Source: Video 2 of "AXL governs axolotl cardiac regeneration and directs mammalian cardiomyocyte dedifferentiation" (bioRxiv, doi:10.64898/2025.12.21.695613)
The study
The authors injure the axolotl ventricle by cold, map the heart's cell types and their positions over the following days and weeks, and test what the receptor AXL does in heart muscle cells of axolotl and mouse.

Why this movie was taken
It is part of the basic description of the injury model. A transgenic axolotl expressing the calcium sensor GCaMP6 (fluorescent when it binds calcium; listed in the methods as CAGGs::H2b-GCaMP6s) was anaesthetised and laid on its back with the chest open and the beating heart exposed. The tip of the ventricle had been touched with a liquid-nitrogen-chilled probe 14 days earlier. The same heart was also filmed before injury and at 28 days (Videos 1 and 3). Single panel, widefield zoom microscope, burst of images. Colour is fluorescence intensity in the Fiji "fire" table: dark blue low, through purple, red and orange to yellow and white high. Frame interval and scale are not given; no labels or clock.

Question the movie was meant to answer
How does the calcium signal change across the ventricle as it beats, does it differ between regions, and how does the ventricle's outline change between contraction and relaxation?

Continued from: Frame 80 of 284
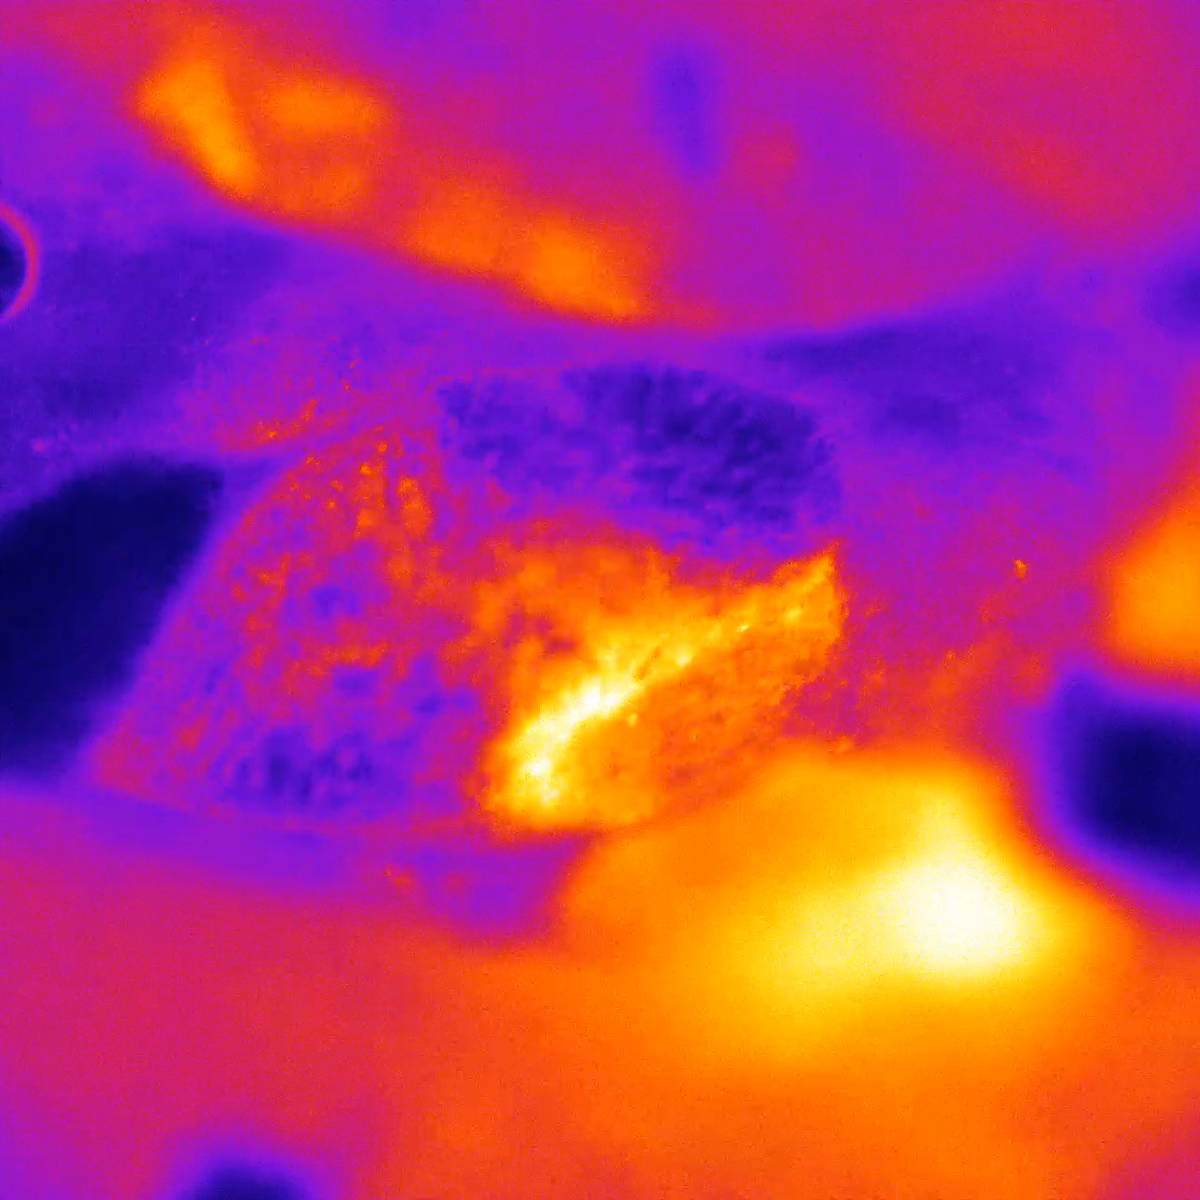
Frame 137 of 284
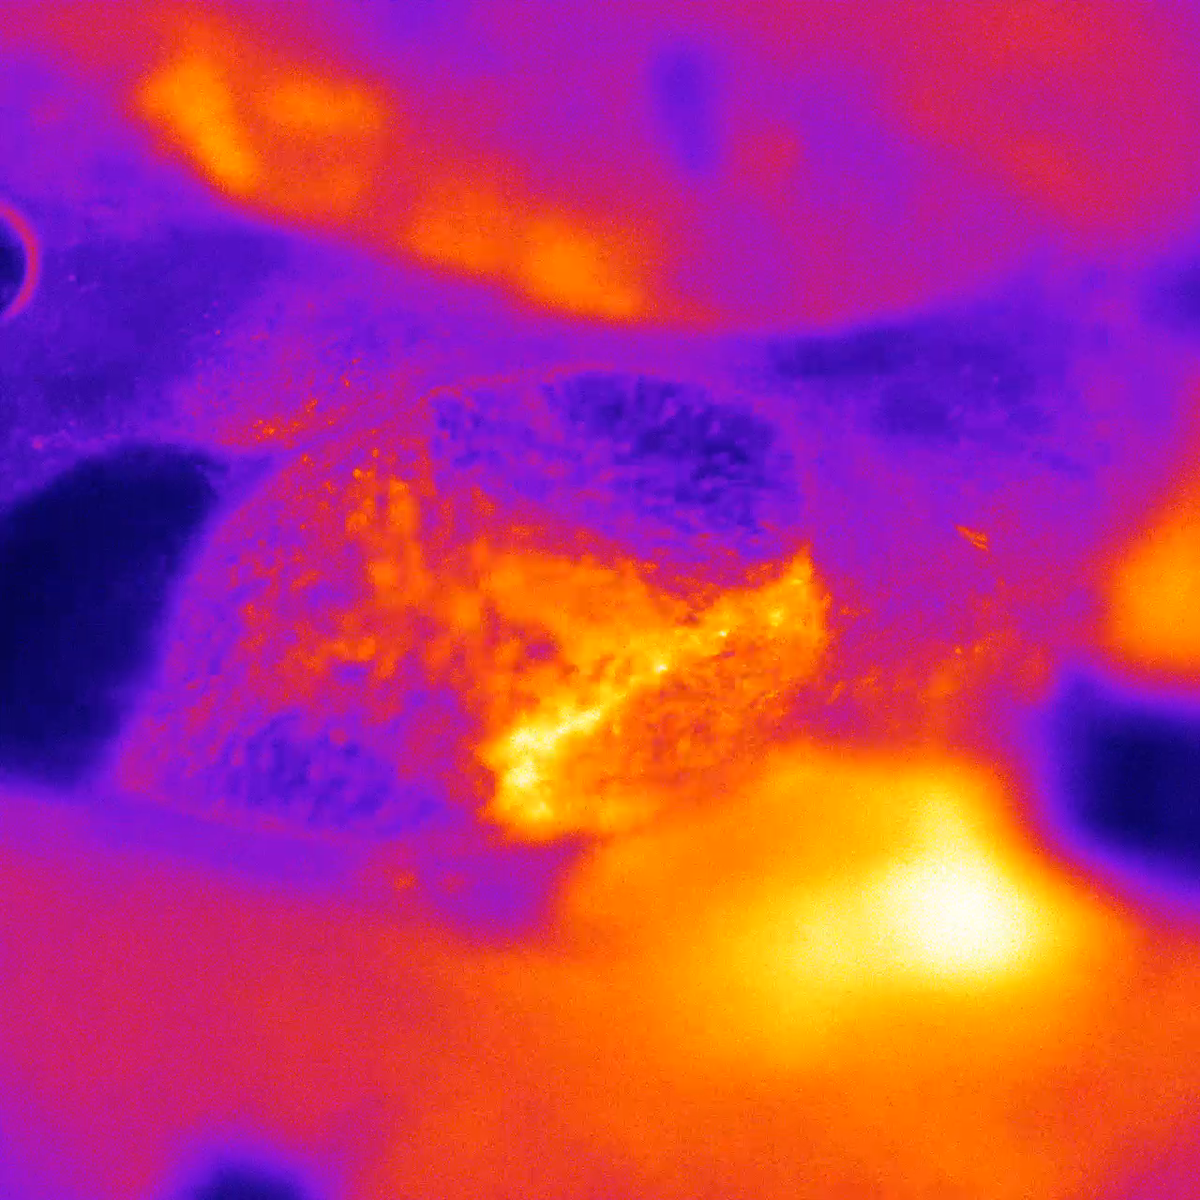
The ventricle did not visibly change state: about two more beats passed with the same timing (roughly 27 frames each) and regional pattern, so pacemaker drive and conduction appear stable. The current view is slightly later in the low-calcium phase than the previous one, which explains the drawn-in side wall. GCaMP6 again rises faster than it falls, as expected if calcium enters the cytosol quickly and is pumped away more slowly, with the sensor adding delay.

The side wall turns inward early in the calcium fall, does most of its inward travel while the signal is dropping, and is innermost midway through the next rise. It then moves outward through the peak. Measured from side wall to tip, the ventricle is therefore shortest during the upstroke and longest as the signal starts to fade, while the coarse lobe is smallest near peak signal. The lobe thus follows the order expected of calcium-driven contraction and the side wall does not. Sensor lag, blood moving between regions, atrial filling or the heart swinging could put that wall out of step.

The patch beyond the ridge again changes only modestly, with no sign of recovery or loss of activity across these beats.

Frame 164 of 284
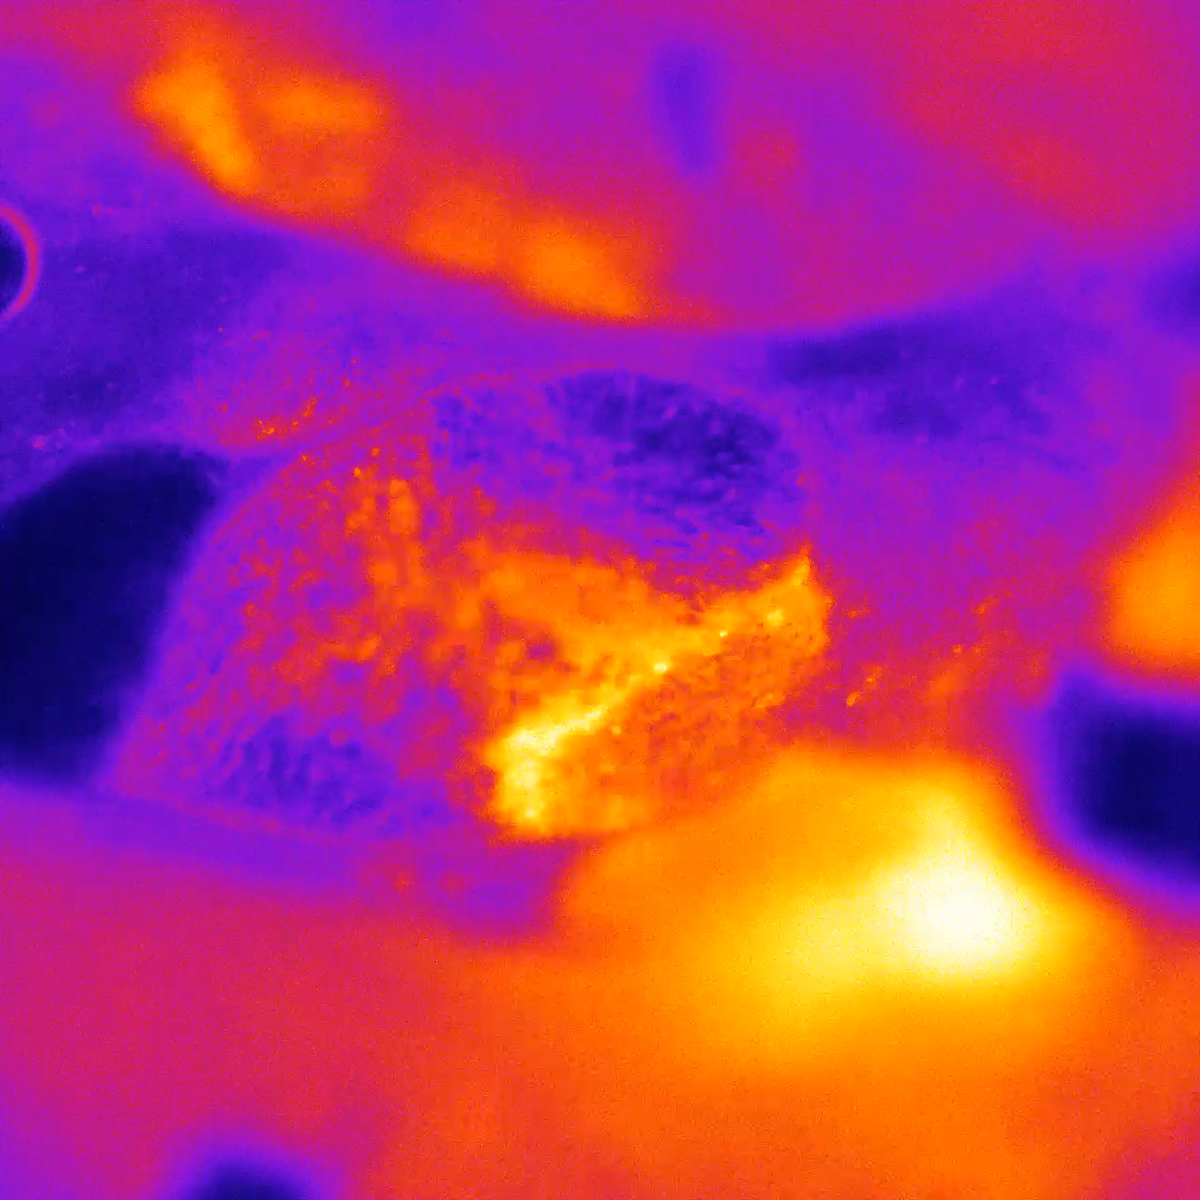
The ventricle completes one beat, about 27 frames long, and returns to almost the same calcium level, shape and strand pattern. Pacing, conduction and calcium clearance therefore look unchanged, with no sign of fatigue.

The coarse lobe shrinks to roughly half its visible area as GCaMP6 rises and the dark spaces between its strands close, then bulges outward as it dims. This strengthens the case for working muscle that squeezes out blood and refills, although blood leaving would also brighten it.

The patch beyond the ridge does not shrink at any point in this beat; its surface markings keep their spacing or spread slightly apart. It is therefore probably carried and perhaps stretched by the muscle around it, as expected of a non-contracting wound, though tilting of the surface could hide some shortening.

The large dark flecks in the central muscle deepen as the signal falls, then lose contrast while neighbouring muscle is still dimming. This fits blood shifting between trabeculae better than calcium clearance alone. The speckled tissue just outside the ventricle brightens slightly with the beat, probably from scattered ventricular light. The patch brightens somewhat more, but it also lies closer to the bright muscle, so this is weak evidence of active muscle there.

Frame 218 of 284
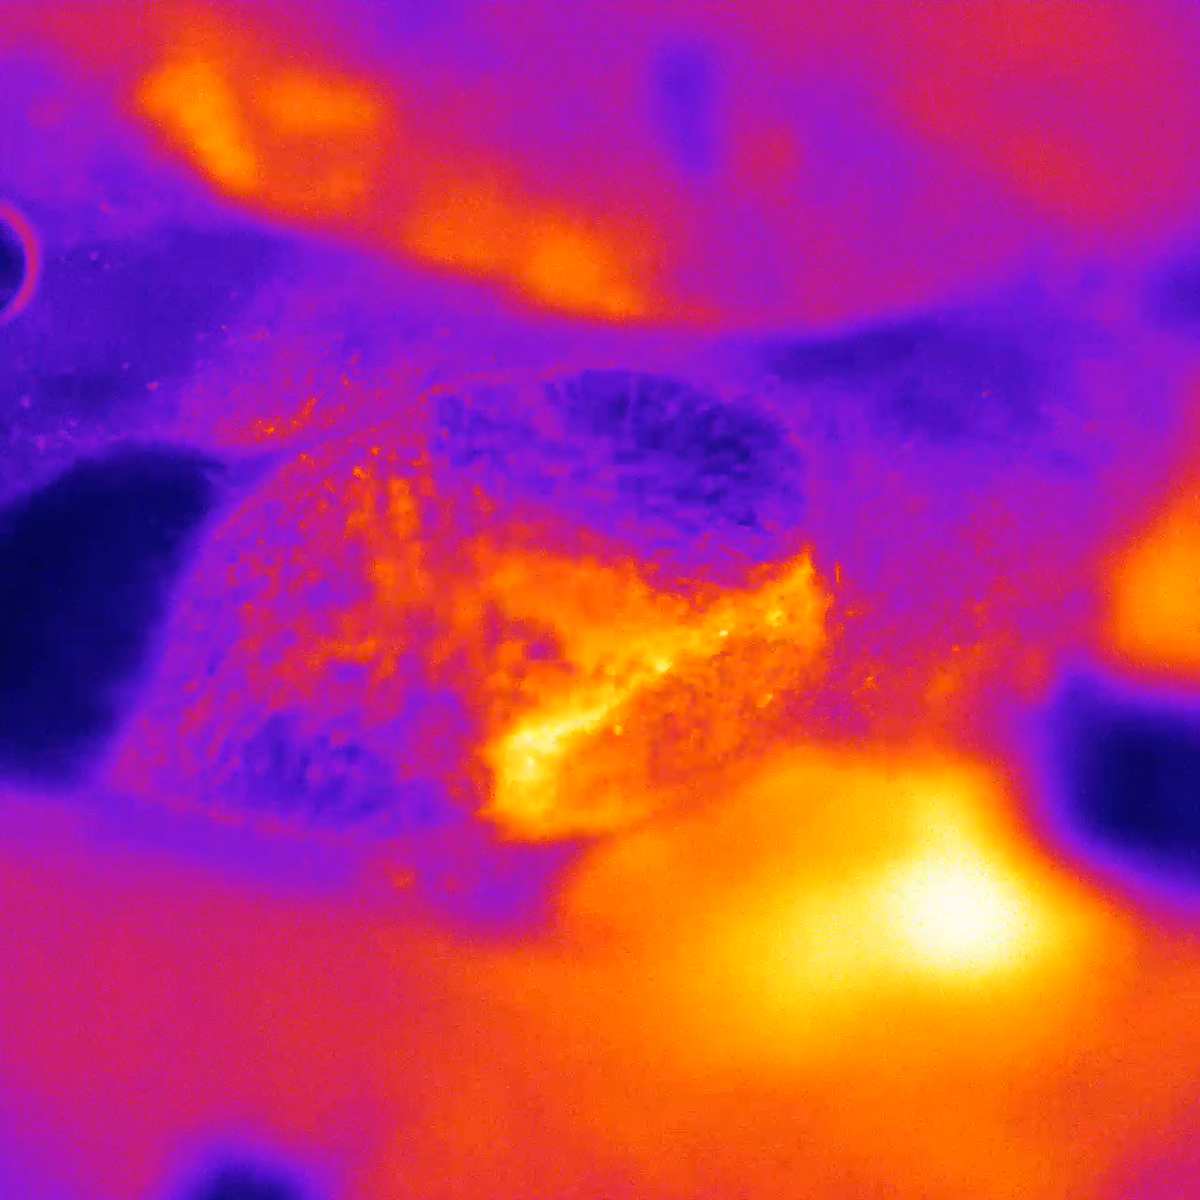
The ventricle's state has not visibly changed. Two more beats have passed at about 27 frames each, and the muscle returns to almost the same resting calcium level, strand pattern and outline. In the beat followed here, central muscle, side wall and coarse lobe all respond within a few frames of one another, so conduction shows no sign of block in the muscle that responds. Nothing can be said about conduction inside the quiet patch. Display saturation could still hide beat-to-beat differences in peak calcium.

This beat strengthens the case for refilling. Dark flecks appear near the lower margin and in the centre while the muscle around them is still brightly fluorescent, just as the side wall extends outward. Blood re-entering spaces between trabeculae explains this better than patchy calcium clearance, and a slow nuclear sensor may keep the muscle bright after it starts relaxing.

The patch beyond the ridge still moves with the ventricle and brightens only slightly. This fits a passive or weakly active injured tip but does not prove it.

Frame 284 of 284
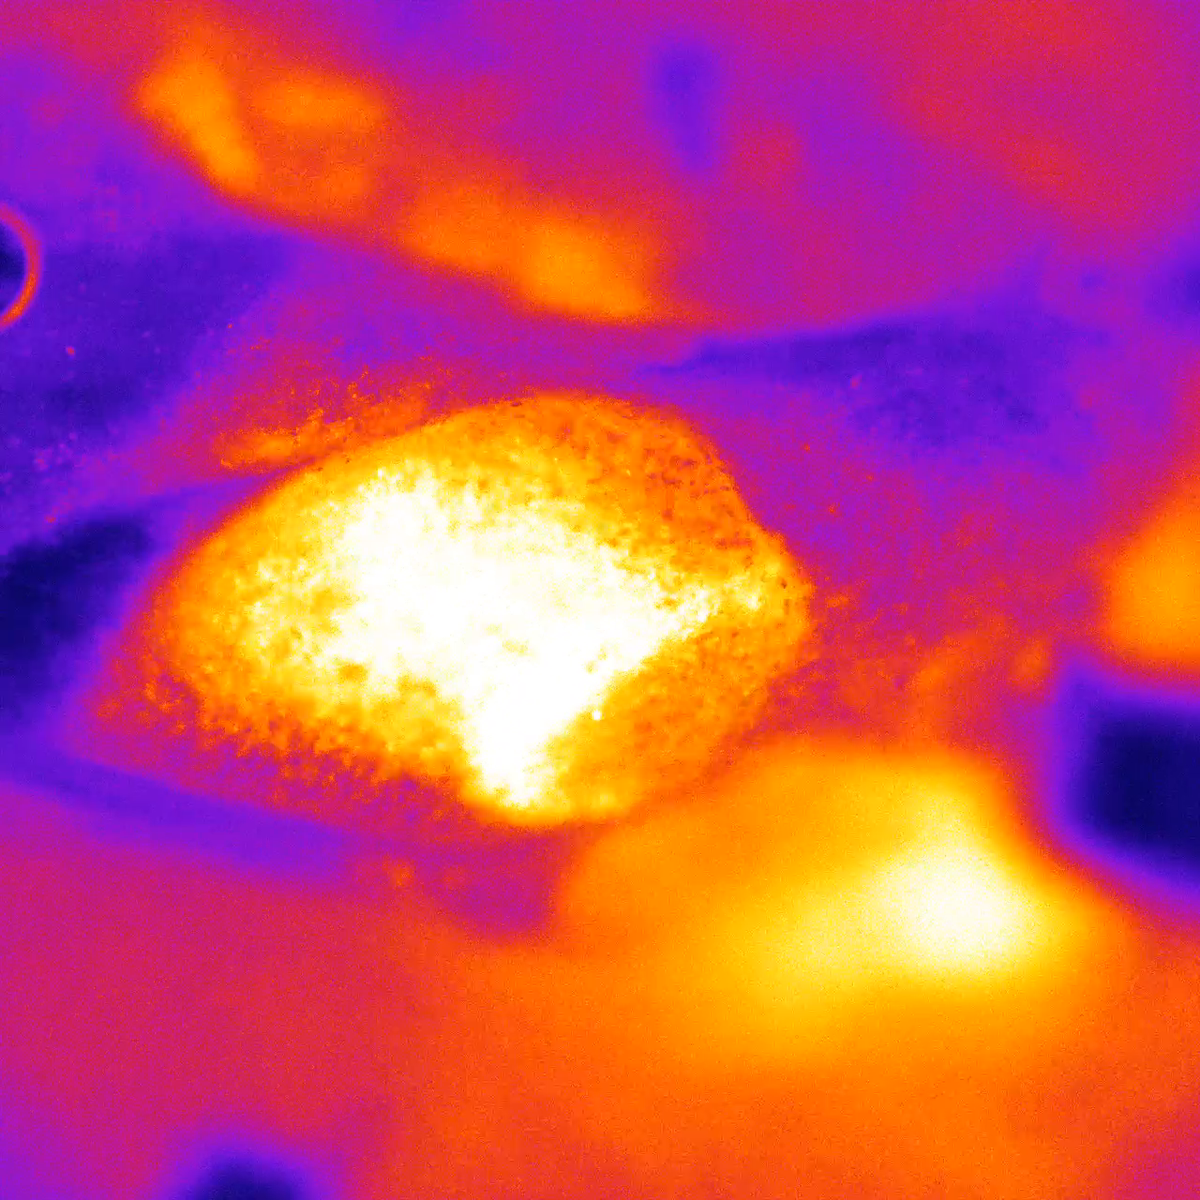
The ventricle ends the movie near the calcium peak of another normal beat. Its central muscle saturates GCaMP6, the coarse lobe is bright and drawn in, and signal and outline almost match the peak 27 frames earlier. Pacing and conduction therefore held throughout, with the rise (about 10 frames) still faster than the fall (about 14).

The regions move out of step. The side wall is innermost midway through the calcium rise and already extends before the signal falls, while the coarse lobe is still drawing in. Blood or pressure shifting toward the side wall as the lobe contracts could explain it; sensor lag or the heart swinging could too.

The patch beyond the ridge brightens only slightly. It lies at the end of the ventricle away from the dark chamber, where the same heart before injury brightened strongly with every beat. That loss makes it very probably the cryoinjured tip, with little calcium activity of its own beside regularly beating muscle at 14 days. Scar autofluorescence and scattered light from the ridge still limit how much residual activity could be seen.

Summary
The axolotl ventricle beats as coupled trabecular muscle: each action potential probably spreads from cell to cell, calcium rises and drives shortening, and its removal allows relaxation. GCaMP6 reports this cycle, with delay, especially if the sensor is nuclear. At 14 days after cryoinjury, the ventricle completes about ten and a half regular beats in 284 frames, about 27 frames each, with no drift in rhythm.

Within a beat, calcium rises over about 10 frames and falls over about 14. Central muscle and the coarse lobe start almost together (frames 1–8), but the centre reaches a much higher signal. The lower margin, side wall and centre dim first, the lobe slightly later and abruptly, and the ridge last (frames 14–28). The lobe shrinks to roughly half its area near peak signal, and its dark spaces close and reopen, probably as blood leaves and returns. The patch beyond the ridge, very probably the wound, changes only modestly and does not shrink. Low-calcium views (frames 1, 80 and 164) and high-calcium views (frames 14 and 284) recur, so pacing and conduction stay stable.

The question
The movie answers much of it. Calcium clearly cycles across the ventricle and differs by region: strong centrally, weaker in the coarse lobe, small beyond the ridge (frames 1, 8, 14, 21, 28; repeated to 284). The same heart before injury (Video 1) brightened strongly right to its tip, so the quiet patch is new. At 28 days (Video 3) muscle brightens strongly over most of the visible ventricle, with a strip at the tip side still responding less. This suggests recovery, but the changed view prevents matching the patch exactly. Saturation hides peak size, and blood, motion and scattered light also alter signal.

The outline changes regionally. The lobe draws in at high signal (frames 14, 284) and bulges at low signal (frame 80), as contraction and relaxation predict. The side wall extends from mid-rise to the start of the fall and retracts mostly as the signal falls, so it cannot be read the same way.

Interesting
1. The side wall and dark space exchange area every beat, and the wall is longest about a third of a cycle before the calcium low (kymograph, frames 14–21). Before injury and at 28 days, the ventricle lengthened into a similar dark chamber close to the calcium low. The space is therefore probably an atrium, but the early timing at 14 days is unexplained: sensor lag in a differently timed beat, the side wall bulging under pressure, or the heart swinging could cause it. Confidence is high in the pattern, low in the cause. Imaging blood flow and pressure with a fast cytosolic sensor would test this.

2. The patch keeps or slightly spreads its surface area while the nearby lobe shrinks by about half. It is probably non-contracting tissue moved, and perhaps stretched, by its neighbours. Echocardiography elsewhere finds a non-contracting region in cryoinjured axolotl ventricles that shrinks over time (PMC12862128). Confidence is moderate, because surface tilt affects area. Depth-resolved strain imaging, then histology of the same heart, would test it.

3. The ridge beside the patch is bright at rest and stays saturated longest. Border muscle may hold more calcium or clear it slowly, but the uninjured heart also dims last toward its tip, so this may be a normal base-to-tip gradient that the display clips. Reporter level, thickness or autofluorescence could add to it. Confidence in an injury effect is low. Unsaturated ratiometric imaging at both times would test it.

